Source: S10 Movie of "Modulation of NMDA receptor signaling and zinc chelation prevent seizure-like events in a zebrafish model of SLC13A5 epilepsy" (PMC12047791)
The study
The authors made zebrafish with CRISPR loss-of-function mutations in slc13a5a (5a) and slc13a5b (5b), the two paralogs of the human citrate transporter gene SLC13A5, and study brain activity, metabolism and behaviour, and the effects of NMDA receptor signalling and zinc on them.

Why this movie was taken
It is the vehicle control for a zinc chloride treatment. A living 3 dpf 5a-/-;5b-/- double mutant larva was kept for 2 hours in vehicle (E3 water), immobilised with alpha-bungarotoxin and tricaine, embedded in agarose and filmed in the midbrain. It carries Tg(elavl3:Hsa.H2B-GCaMP6s), a neuron-specific calcium sensor (green, brighter when calcium rises). One panel, a single confocal plane, 10X objective. The methods give 9.6 frames per second for about 5 min; the caption says 1,000 fps, and the file has 360 frames, so the real time per frame is unsure. No clock, scale bar or labels are seen in the frames supplied.

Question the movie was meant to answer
How does the calcium signal of individual midbrain neurons behave over time in a vehicle-treated double mutant larva?

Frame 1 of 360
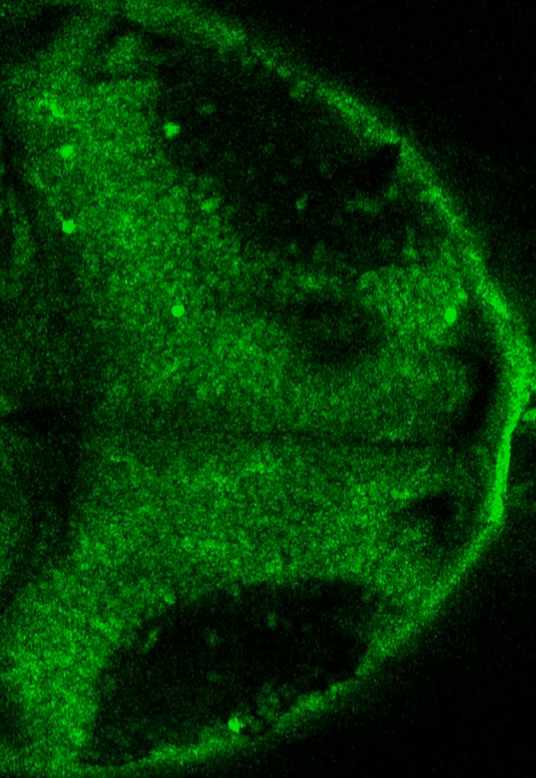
The optic tectum, the main visual centre of the larval midbrain, dominates this plane. Its neurons carry the calcium sensor on histone H2B, so the signal comes from nuclei: densely packed cell bodies form the bright granular tissue beside the dark midline, while the two dark lateral ovals are probably tectal neuropil, where axons and dendrites meet and only scattered nuclei lie. The tissue nearest the midline and rim may include neighbouring regions such as pretectum, and the dim tissue beyond the dark band at the end away from the rim is probably hindbrain. The outer rim is probably skin rather than neurons.

When a neuron fires, calcium enters through voltage-gated channels and NMDA receptors and reaches the nucleus, so the sensor reports bursts slowly, over seconds. SLC13A5 normally imports citrate with sodium. Citrate binds zinc, and zinc restrains NMDA receptors; without both paralogs, extracellular citrate might therefore build up and loosen that brake [PMC6155422]. This vehicle-treated mutant gives the baseline against which added zinc is judged. Tricaine blocks sodium channels, but in 4 dpf larvae it did not significantly lower tectal activity [PMC11458748], so it need not silence these neurons.

For now, most neurons share a dim, even signal. About seven isolated nuclei or cells stand out, six of them on one side of the midline and one at the edge of the opposite neuropil. They could be firing, expressing more sensor, or dying with calcium overload; only their change over time can tell.

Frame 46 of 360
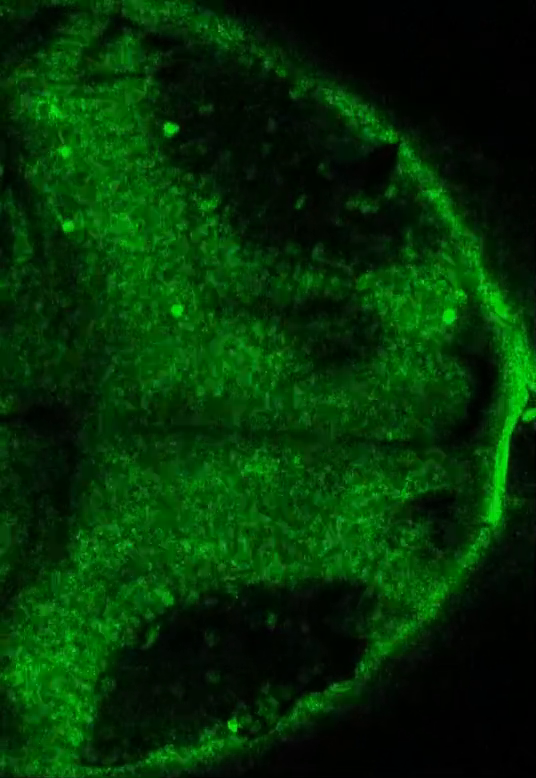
The tectal network stays quiet over this interval: no neuron completes a clear rise and decay, and no calcium wave crosses the tissue or the midline. The finer mottling among the packed cell bodies changes from frame to frame, but it is no larger than noise and video compression, so it should not be read as firing.

The isolated bright cells all remain bright and in place. The one at the edge of the opposite neuropil and the deepest one on the other side dim by roughly 7 to 8%, which slow calcium recovery, bleaching or a small focus change could each explain. That weakens the idea that they were caught in single brief bursts, since a nuclear calcium signal should fade once firing stops.

How strongly depends on timing. At 9.6 frames per second only about 5 seconds have passed. But 5 minutes at that rate would be 2,880 images, exactly eight for each of the 360 here, so the file probably spans the full 5 minutes and this interval nearly 40 seconds, well beyond the 3.5 to 4.1 second decay reported for this sensor [PMC8154985]. Sustained calcium, high sensor expression or dying cells are therefore likelier, but unseparated. Any hyperexcitability in this mutant is not showing as synchronous activity here.

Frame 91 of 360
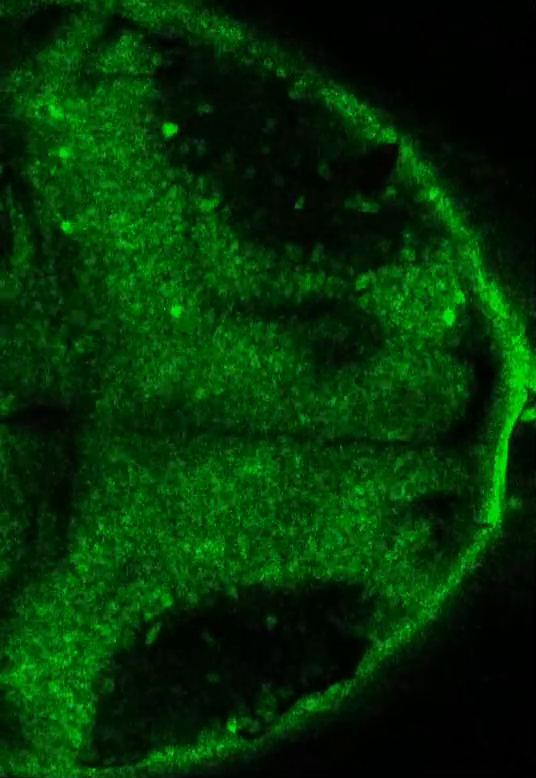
Single neurons begin to leave the calcium baseline. Far behind the neuropil, on the side with fewer bright cells, one already bright nucleus gains about a third in signal, peaks near frame 58 and is back at rest by about frame 70. On the same side, beside the midline and toward the outer rim, a second, elongated nucleus rises from about frame 77, doubles its signal by frame 85 and is still well above rest at the end. The surrounding tissue does not change with either, so focus drift is an unlikely cause and a burst of firing the likeliest. The two events are far apart in place and time, so this is independent activity, not a synchronous discharge.

Their pace bears on the clock. The first event lasts about 17 frames at half its height, under 2 seconds at 9.6 frames per second but 14 seconds if 5 minutes fill the file; a sensor that decays over 3.5 to 4.1 seconds [PMC8154985] fits the second.

Most isolated bright cells stay lit, now for probably about 75 seconds, which a single brief burst could not sustain. High sensor expression, lasting calcium elevation, a dying cell or rapid tonic firing remain. The exception is the cell at the opposite neuropil edge, which keeps dimming slowly, while a small bright spot beside the bright cell near the rim grows brighter.

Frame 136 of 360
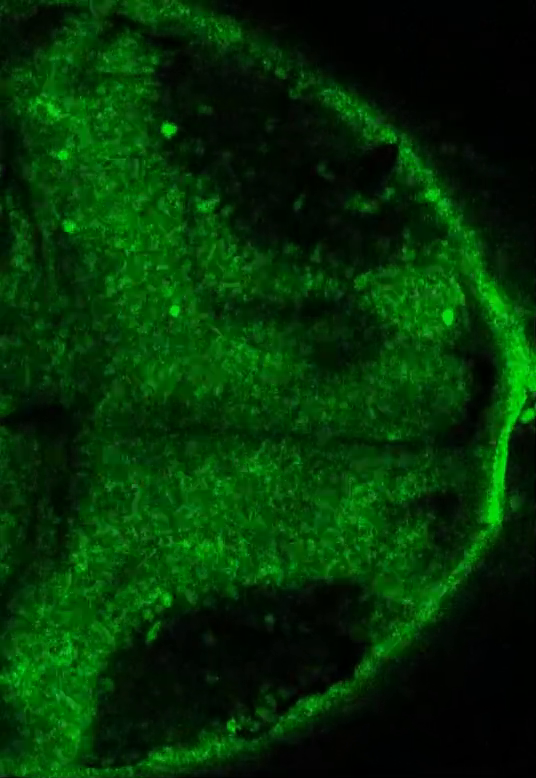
Several tectal neurons fire one after another, each on its own. The elongated neuron beside the midline returns to rest by about frame 105. On the other side, a nucleus near the outer rim doubles its signal at frame 96 and relaxes within about 15 frames. Three more on that side follow: one at the far end of the tectum near frame 108 and one between midline and neuropil near frame 110, each gaining about 40 to 50%, then one near frame 117 that almost doubles. This last neuron lies just beside a persistently bright cell, which does not change with it, so the rise is a real single-cell event rather than a shift in focus.

The three late peaks fall within about 8 seconds if 5 minutes fill the file, but the cells are widely separated and the tissue between them stays dim. They could share weak input or coincide by chance; no wave or seizure-like recruitment links them. Each event is about 9 to 12 frames wide at half height, roughly 8 to 10 seconds on that clock.

Most isolated bright cells hold their signal, neither pulsing nor fading together. The cell at the opposite neuropil edge continues its slow decline, and the small bright spot beside the bright cell near the rim loses much of its signal, either as calcium falls in one neuron or as it leaves the focal plane. The steady cells stay compact and whole, without visible fragmentation, though the interval is probably too short to exclude dying cells.

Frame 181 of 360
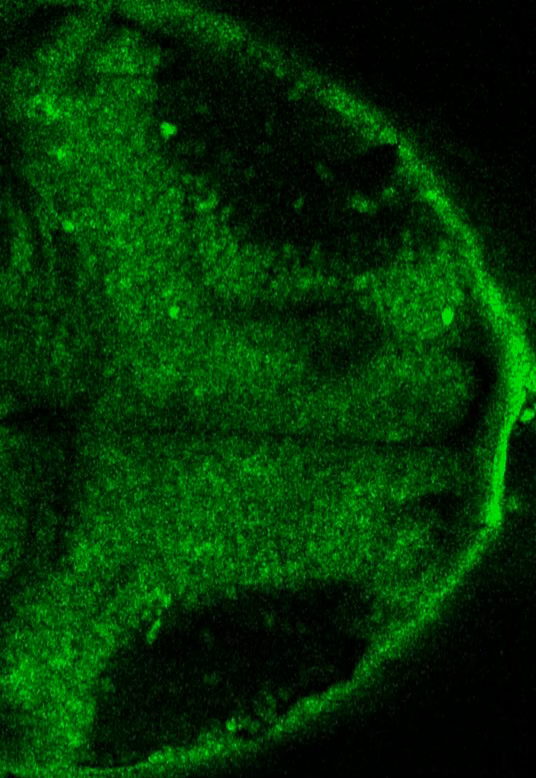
Firing continues in scattered single neurons on both sides of the midline. On the side with most of the bright cells, a nucleus in the lobe of tissue beside the outer rim brightens by about half at frame 165, and another nearer the midline does the same at frame 173; each is back near rest within about 10 frames of its peak. Across the midline, a neuron close to the neuropil rises from about frame 170, gains some 60% by frame 179 and is still high at the end. Their neighbours stay dim, so these look like independent bursts rather than a wave of recruitment. The sharper speckle at the end spreads over the dark surroundings too, so it is image noise and not part of this activity.

The most strongly lit cells, at the neuropil edge and near the outer rim, keep their signal, probably for 2.5 minutes by now. Two smaller bright cells deep in the packed layer seem weaker at the end, but their peak signal drops only by about 1 to 2% over the interval, so the noisier image explains most of that impression.

In other work, tectal neurons fire spontaneously in compact groups that form without input from the eye [PMC6021757]. Only single cells are resolved here. Rises smaller than about a third of the resting signal would be lost in the noise, so weaker partners could be missed.

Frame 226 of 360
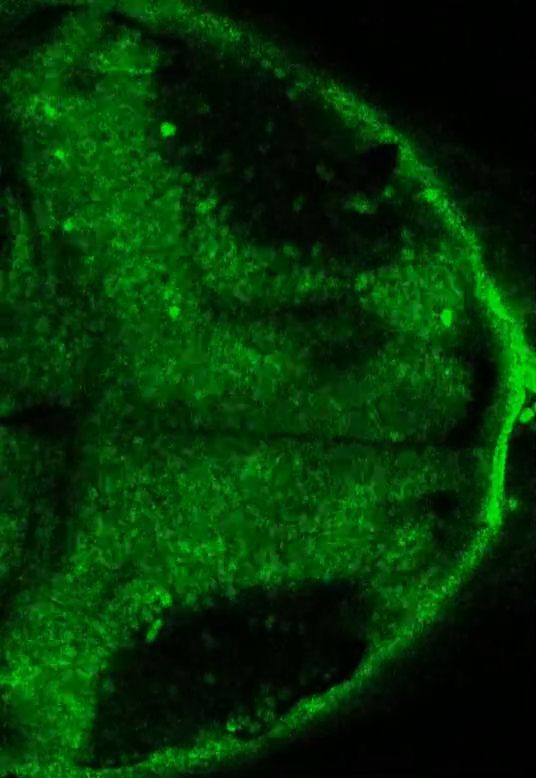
Sparse single-neuron firing goes on. The neuron near the opposite neuropil relaxes by about frame 195. Two more on that side, both toward the end of the tectum away from the rim, then brighten briefly by 40 to 50%: one beside the midline near frame 190 and one farther out near frame 202. In the lobe beside the outer rim, on the side with most of the bright cells, another nucleus climbs more slowly and is about 40% above rest at the end. These events barely overlap, and nothing crosses the midline as a wave. The smoother texture at the end is compression, not a fall in calcium.

A small, slightly brighter cluster of cell bodies beside the midline, opposite the side with most of the bright cells, keeps its place and level throughout. It is probably a stable difference in nuclear packing, sensor expression or resting calcium, rather than a firing assembly.

The isolated bright cells are diverging. Those at the near neuropil edge and the rim hold steady, probably for just over 3 minutes now, which favours a steady, cell-specific cause. The deepest one loses about 5% over the interval, continuing a slow decline, and the cell at the opposite neuropil edge has lost about a third of its starting signal. Such slow, separate fading could be calcium recovery, but slow focus drift would look the same.

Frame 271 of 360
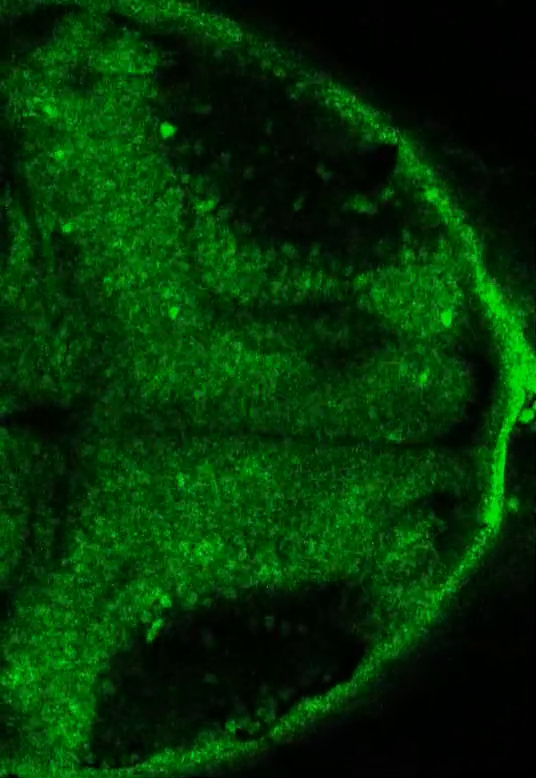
Firing gathers in one small lobe of neurons beside the outer rim, on the side with most of the bright cells. The nucleus there that was rising relaxes by about frame 250; a close neighbour nearly doubles its signal near frame 233 and is quiet again by 245; and a third neuron, slightly nearer the midline, lights up from about frame 256 and is still climbing at the end. That rise of some 15 frames takes 12 seconds if 5 minutes fill the file, so it probably follows a sustained burst rather than a single spike. The neurons take turns rather than firing together, so they may be an active local group, but nothing shows that one drives the next.

Across the midline, a dim nucleus near the rim brightens briefly around frame 237. Farther from the rim, a stronger event begins near frame 240, raises one nucleus by about half at frame 264 and has barely begun to fall by the end, as a slow nuclear sensor should behave after a burst. The bright cell by the rim stays level, which argues against a focus shift.

Tricaine therefore has not silenced these neurons. The tissue as a whole remains dim and no wave appears. Most long-lasting bright cells remain lit, still favouring a steady, cell-specific cause, while the one at the opposite neuropil edge keeps fading.

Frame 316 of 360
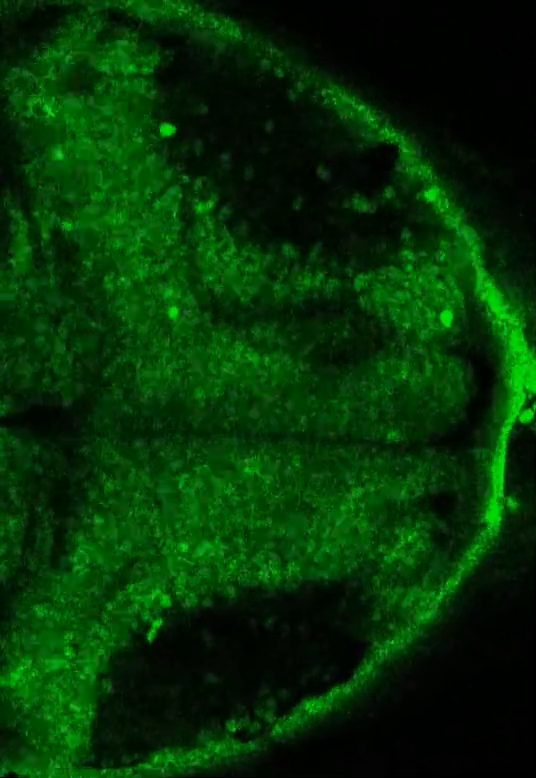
Two neurons complete their calcium transients. The one in the lobe beside the outer rim goes on rising until frame 281, at nearly twice its resting signal, then loses half of that rise in about 7 frames and is at rest by about frame 310. Across the midline, the neuron whose rise began earlier fades as well, halfway by about frame 287 and fully by 300. This is what is expected when firing stops and calcium is pumped out of the cytoplasm and drains from the nucleus. The bright cell close to the first neuron keeps its signal, so focus drift is an unlikely cause.

The half-fall takes about 0.7 seconds at 9.6 frames per second, or 6 seconds if 5 minutes fill the file. Nuclear GCaMP6s has a reported decay time of 3.5 to 4.1 seconds [PMC8154985], so the shorter timescale is hardly possible and the longer one fits.

The two transients overlap in time but lie far apart, and the cells between them stay dim. No new neuron clearly starts, so activity remains sparse and single-celled, without network discharge. The isolated bright cells at the near neuropil edge and the rim stay lit, still suggesting a steady source, whereas the deepest one loses more than a tenth of its signal in this interval.

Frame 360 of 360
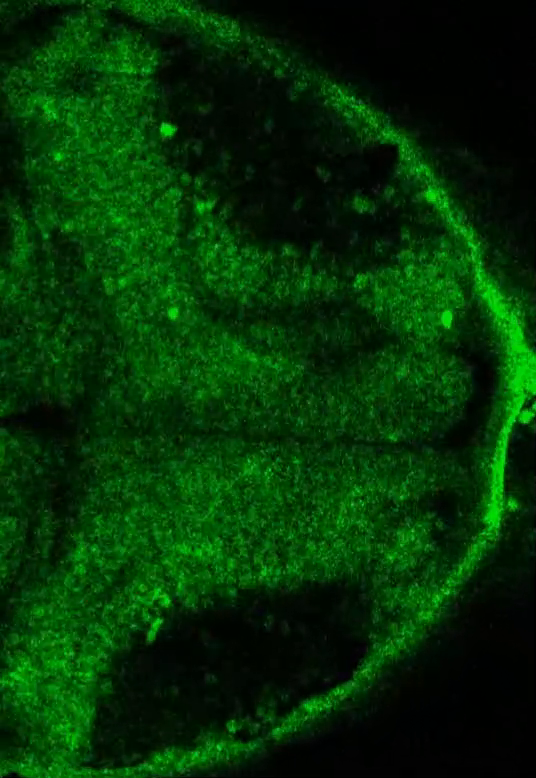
The tectal network ends near resting calcium, with no nucleus showing a clear new rise and decay and no recruitment across the midline. After the scattered transients before it, this pause may simply reflect how sparse the firing is. The graininess over both halves is noise and compression, so it is not rising activity.

A faint, nucleus-sized spot stays visible right at the midline, toward the outer rim. It is a different cell from the one that completed a transient, which lies farther from the midline and remains at rest. The midline cell has been faintly brighter than its surroundings all along, so high sensor expression or raised resting calcium fits it better than a burst.

The isolated bright cells end divided. Those at the near neuropil edge, near the rim and in the middle of the packed layer outlast the file, probably 5 minutes, which favours high sensor expression or lasting calcium elevation over brief firing. The cell at the opposite neuropil edge has lost over 40% of its starting signal, and the deepest one about a third. Over the movie this mutant's neurons fire singly and briefly rather than together. Whether they do so more than normal, and whether zinc changes it, needs the wild-type and zinc-treated larvae for comparison.

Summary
In this larva's midbrain, mostly optic tectum, firing admits calcium through voltage-gated channels and NMDA receptors, and the nuclear GCaMP6s reports it slowly. Loss of citrate uptake could let extracellular citrate bind zinc and loosen zinc's brake on NMDA receptors [PMC6155422].

Most packed neurons stay near resting calcium, with no wave and no recruitment across the midline. Against this quiet background, about sixteen single nuclei each rise and fall once, with peaks from frame 58 to frame 281 on both sides of the midline. Signals grow by a third to double, and most events are 8 to 22 frames wide at half height. Five minutes at 9.6 frames per second is eight images for each of the 360 here, so a frame probably stands for 0.83 seconds and most events for about 7 to 18 seconds. At 9.6 frames per second they would end too fast for a sensor that decays over 3.5 to 4.1 seconds [PMC8154985].

About seven isolated cells start bright. Those at the near neuropil edge, near the rim and mid-layer stay bright; the one at the opposite neuropil edge loses over 40% and the deepest about a third. Slow focus drift may contribute to such slow changes, but not to the brief ones, whose neighbours hold steady.

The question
The movie answers this largely. Individual neurons in this vehicle-treated mutant show sparse, mostly single, unsynchronised calcium transients on a low baseline (for example frames 85, 96, 117, 233, 264 and 281). Rises below about a third of the resting signal would be missed, and the uncertain clock makes rates provisional. Tricaine has not silenced the cells, in line with its weak effect on the tectum in other work [PMC11458748].

Counted the same strict way, 14 cells had transients here, against 5 in the paper's wild-type midbrain movie, 21 in the untreated mutant, 20 in the other vehicle or control mutant and 5 in the zinc-treated mutant. That agrees with hyperexcitability that zinc reduces, but it is one larva each, with different planes, brightness and tissue area, so it is not a test.

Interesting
1. Isolated bright cells diverge, some fading while others hold. Fading could be calcium recovery or loss of focus; persistence could be high sensor expression or calcium overload in a dying cell. The divergence is fairly certain, its cause is not. Similar bright cells in the wild-type movie argue against a cause specific to the mutant. Volumetric imaging with a calcium-independent nuclear marker and a cell-death dye would separate these.

2. A few cells along the inner edge of the opposite neuropil, one of them rod-shaped, brighten steadily from the first frames to the last, the rod more than twofold. This is probably cells drifting into focus, since nearby tissue edges change too; a slow calcium rise in neurons or radial glia-like progenitors with residual sensor is less likely. Ratiometric imaging and glial co-labelling would test it.

3. Several transients fall in one small lobe beside the outer rim, at frames 165, 227, 233 and 281, with little overlap. The lobe may hold a more excitable local group, perhaps outside the tectum proper. Confidence is high for the events, low for any link between them. Faster cytoplasmic GCaMP or voltage imaging without tricaine, then with an NMDA receptor blocker, would test whether these cells drive one another.

